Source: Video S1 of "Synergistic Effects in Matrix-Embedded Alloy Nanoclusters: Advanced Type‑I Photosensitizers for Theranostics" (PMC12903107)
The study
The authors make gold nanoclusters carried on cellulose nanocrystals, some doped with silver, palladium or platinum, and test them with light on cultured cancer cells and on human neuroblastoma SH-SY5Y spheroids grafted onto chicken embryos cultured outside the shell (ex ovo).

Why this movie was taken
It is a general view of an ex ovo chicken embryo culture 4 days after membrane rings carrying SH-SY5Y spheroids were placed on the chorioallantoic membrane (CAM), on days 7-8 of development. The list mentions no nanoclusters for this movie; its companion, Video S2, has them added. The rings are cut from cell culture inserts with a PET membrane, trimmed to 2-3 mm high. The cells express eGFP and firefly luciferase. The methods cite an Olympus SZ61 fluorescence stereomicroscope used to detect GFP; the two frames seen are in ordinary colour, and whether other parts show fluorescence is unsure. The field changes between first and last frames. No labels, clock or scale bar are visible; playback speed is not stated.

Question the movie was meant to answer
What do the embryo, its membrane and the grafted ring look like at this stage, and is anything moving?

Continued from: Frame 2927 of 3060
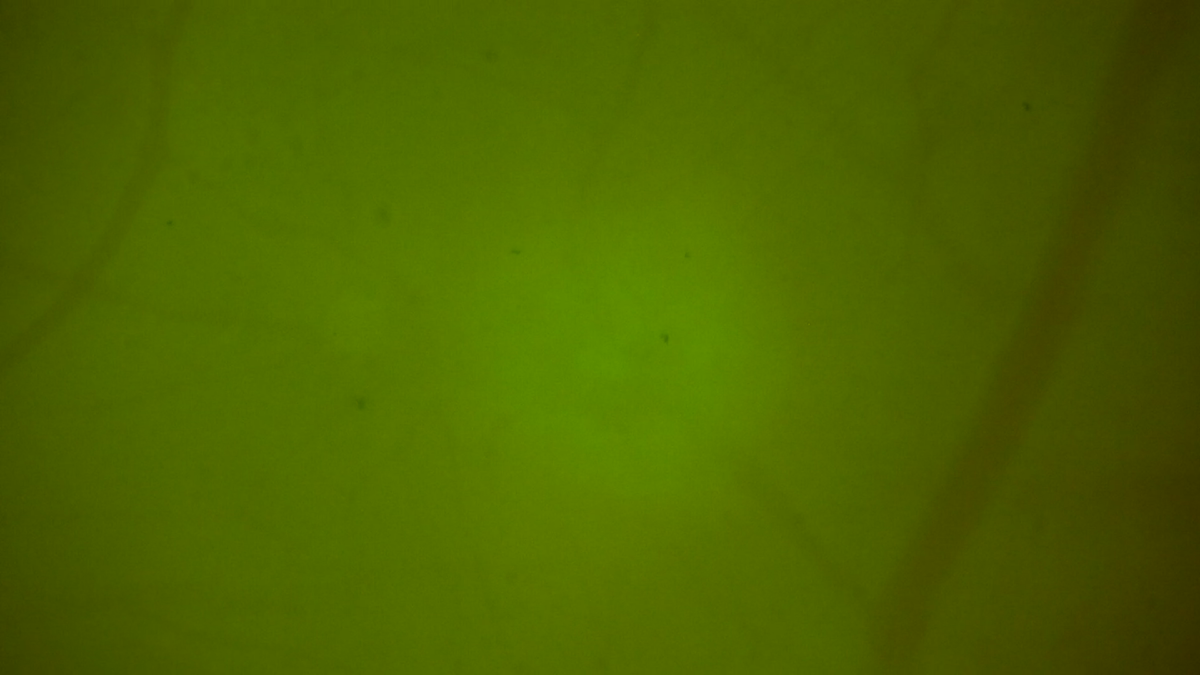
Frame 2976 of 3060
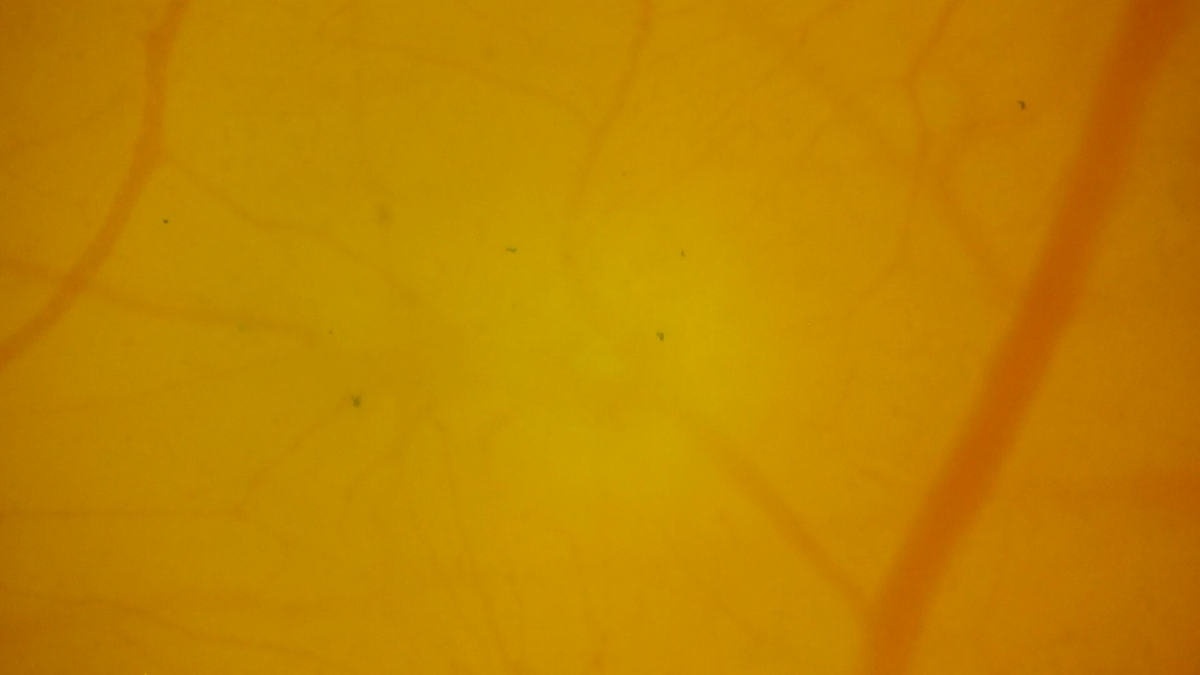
The sheet beneath the CAM slides once more, mostly between frames 2935 and 2955. The bent deep vessel moves along the trunk, away from the connector's junction, by more than half the trunk's width and then slips partly back, while its fork passes under a superficial branch that keeps its place. Something below is still moving, probably the embryo or amnion, although neither is in view.

The graft's blood supply comes back into view as white light is added, mostly in the first half of the interval, and the glow of the focus is progressively swamped. This is the same illumination effect as before, not eGFP loss or new perfusion: the trunk, branches and fine vessels reappear in their old places, filled with haemoglobin.

Having the glow and vessel map so close together confirms that several fine vessels from the side away from the trunk, and some from below, converge near the edge of the glow, next to the small neighbouring spot. If SH-SY5Y cells are attracting these vessels, the pull may be strongest at that margin; an old graft injury or pre-existing branching could explain the offset too. The connector from the trunk can now be followed faintly inside the former glowing rim, so overlying tissue veils it without ending it. No growth or leakage is evident, and flow remains unresolved.

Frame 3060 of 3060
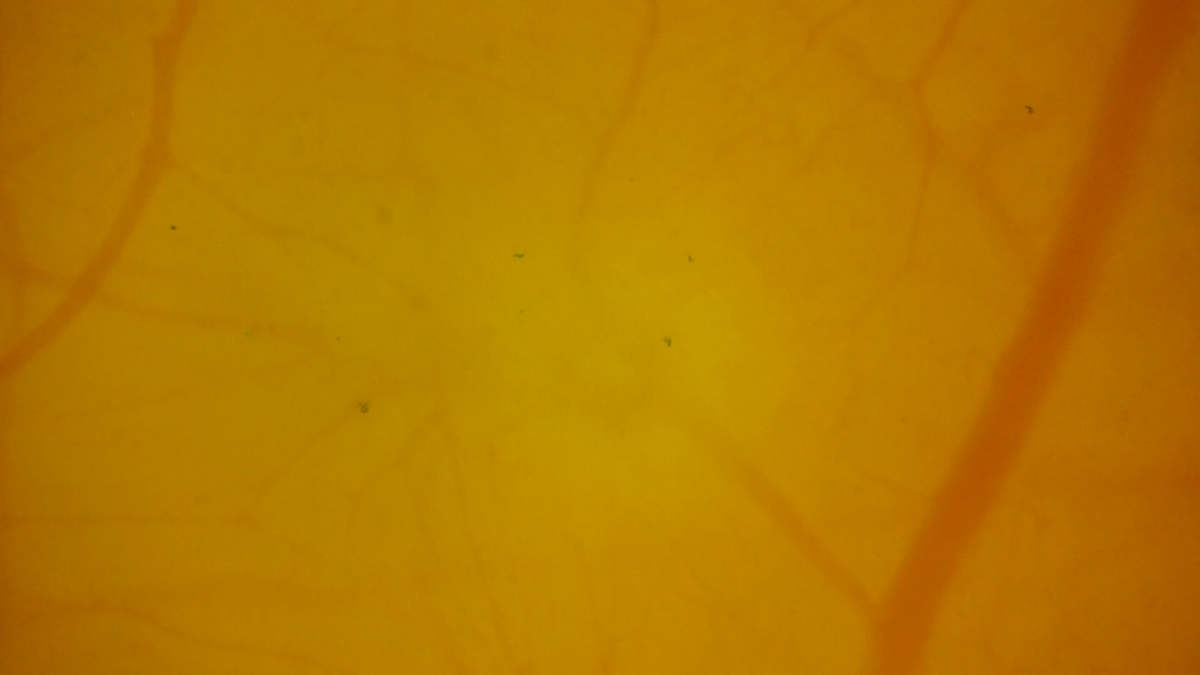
The sheet beneath the CAM moves once more. A blurred, bent vessel beside the trunk slides by up to about half the trunk's width, along it and away from the connector's junction. Its crossing under the trunk shifts gradually, mostly in the second half. Another blurred vessel edges into view on the opposite side of the graft, and the whole sheet probably slips. The sharper superficial branches stay fixed relative to one another, so the graft remains anchored in the CAM. Refocusing also sharpens several of these vessels and could add some parallax. The driver, probably embryonic movement or amniotic contraction, is still unseen.

The focus and the surface specks jitter slightly together. The focus's softer outline goes with a modest fall in light, not eGFP loss.

The movie ends with a blood-filled, probably living host bed around a likely SH-SY5Y graft. It shows no clear growth, leakage or resolvable flow, and it cannot separate graft-induced vessels from pre-existing ones.

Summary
The chick embryo's heart fills a branching CAM circulation, which normally exchanges gas and here also passes through the graft site. The embryo moved repeatedly while the ring stayed nearly still: the eye jerked toward it twice by frame 57, fell back by about frame 91, moved out again near 139, and shifted slightly once more around 463-529. By frame 442 a large vessel could be followed across the ring, and by frame 946 small vessels converged on several pale foci. A deeper, blurred vascular layer, probably yolk sac, slid beneath the CAM around frames 1051-1296 and several times from 2234 to 3060, while superficial vessels kept their places around the graft.

After near-darkness at frame 1422, excitation revealed a rounded glowing focus from frame 1436, clearest between 2801 and 2927. It lies on a hazy patch that was darker than its surroundings in white light, so it probably contains SH-SY5Y cells expressing eGFP. The thick vessel beside it in late frames, called the trunk in later notes, is the enlarged side branch. Magnification and lighting explain the apparent growth and brightness changes. No true growth, new sprouting or leakage was seen, and blood flow was never resolved.

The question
Partly answered. The embryo has a large pigmented eye beneath a well-filled CAM (frame 1). The ring rests on that membrane, and vessels continue beneath its wall without visible blockage or bleeding (frames 442-946). Something is moving: the eye shifts irregularly by more than a tenth of its width (frames 31-190), and the deep layer slides in frames 1051-1296, 2234-2619, 2785-2815 and 2935-3060. This favours a living embryo with motor activity, but no heartbeat is identifiable and the driver of the deep slides is out of view. A glowing focus (frames 1436-2927) probably marks SH-SY5Y cells, although autofluorescence is not excluded. The movie cannot show tumour viability, growth or perfusion.

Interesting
1. Vessel convergence and glow do not coincide. At frame 1436 two patches rise about 7% above background, while the tufts flanking the side branch do not; later, fine vessels meet beside the rounded focus (frames 2234 and 2976). Some hubs may reflect wound responses, sparse grafts or earlier branching. The offset is fairly clear; its cause is uncertain. Compare cell-free rings and image daily from grafting, then stain sections for human nuclei, endothelium and VEGF.

2. A deep layer slides by up to about two widths of the vessel beside the focus (frames 2234-2360) while the graft keeps its place among superficial vessels, suggesting mechanical isolation between layers. Confidence is fairly high, because fixed superficial branches serve as landmarks. Optical coherence tomography with simultaneous embryo recording could locate the layer and its driver.

3. Pale tissue veils host vessels at the glowing foci (frames 1436, 2801 and 2976). It could be tumour on the surface, invading cells or thickened CAM. Some neuroblastoma lines stay as a sheet on the CAM unless it is first treated (PMC5755290), and if the ring's 0.4-micrometre-pore membrane lies between cells and CAM, vessels could not enter the graft. Confocal depth imaging after intravascular lectin, followed by histology, would distinguish these.

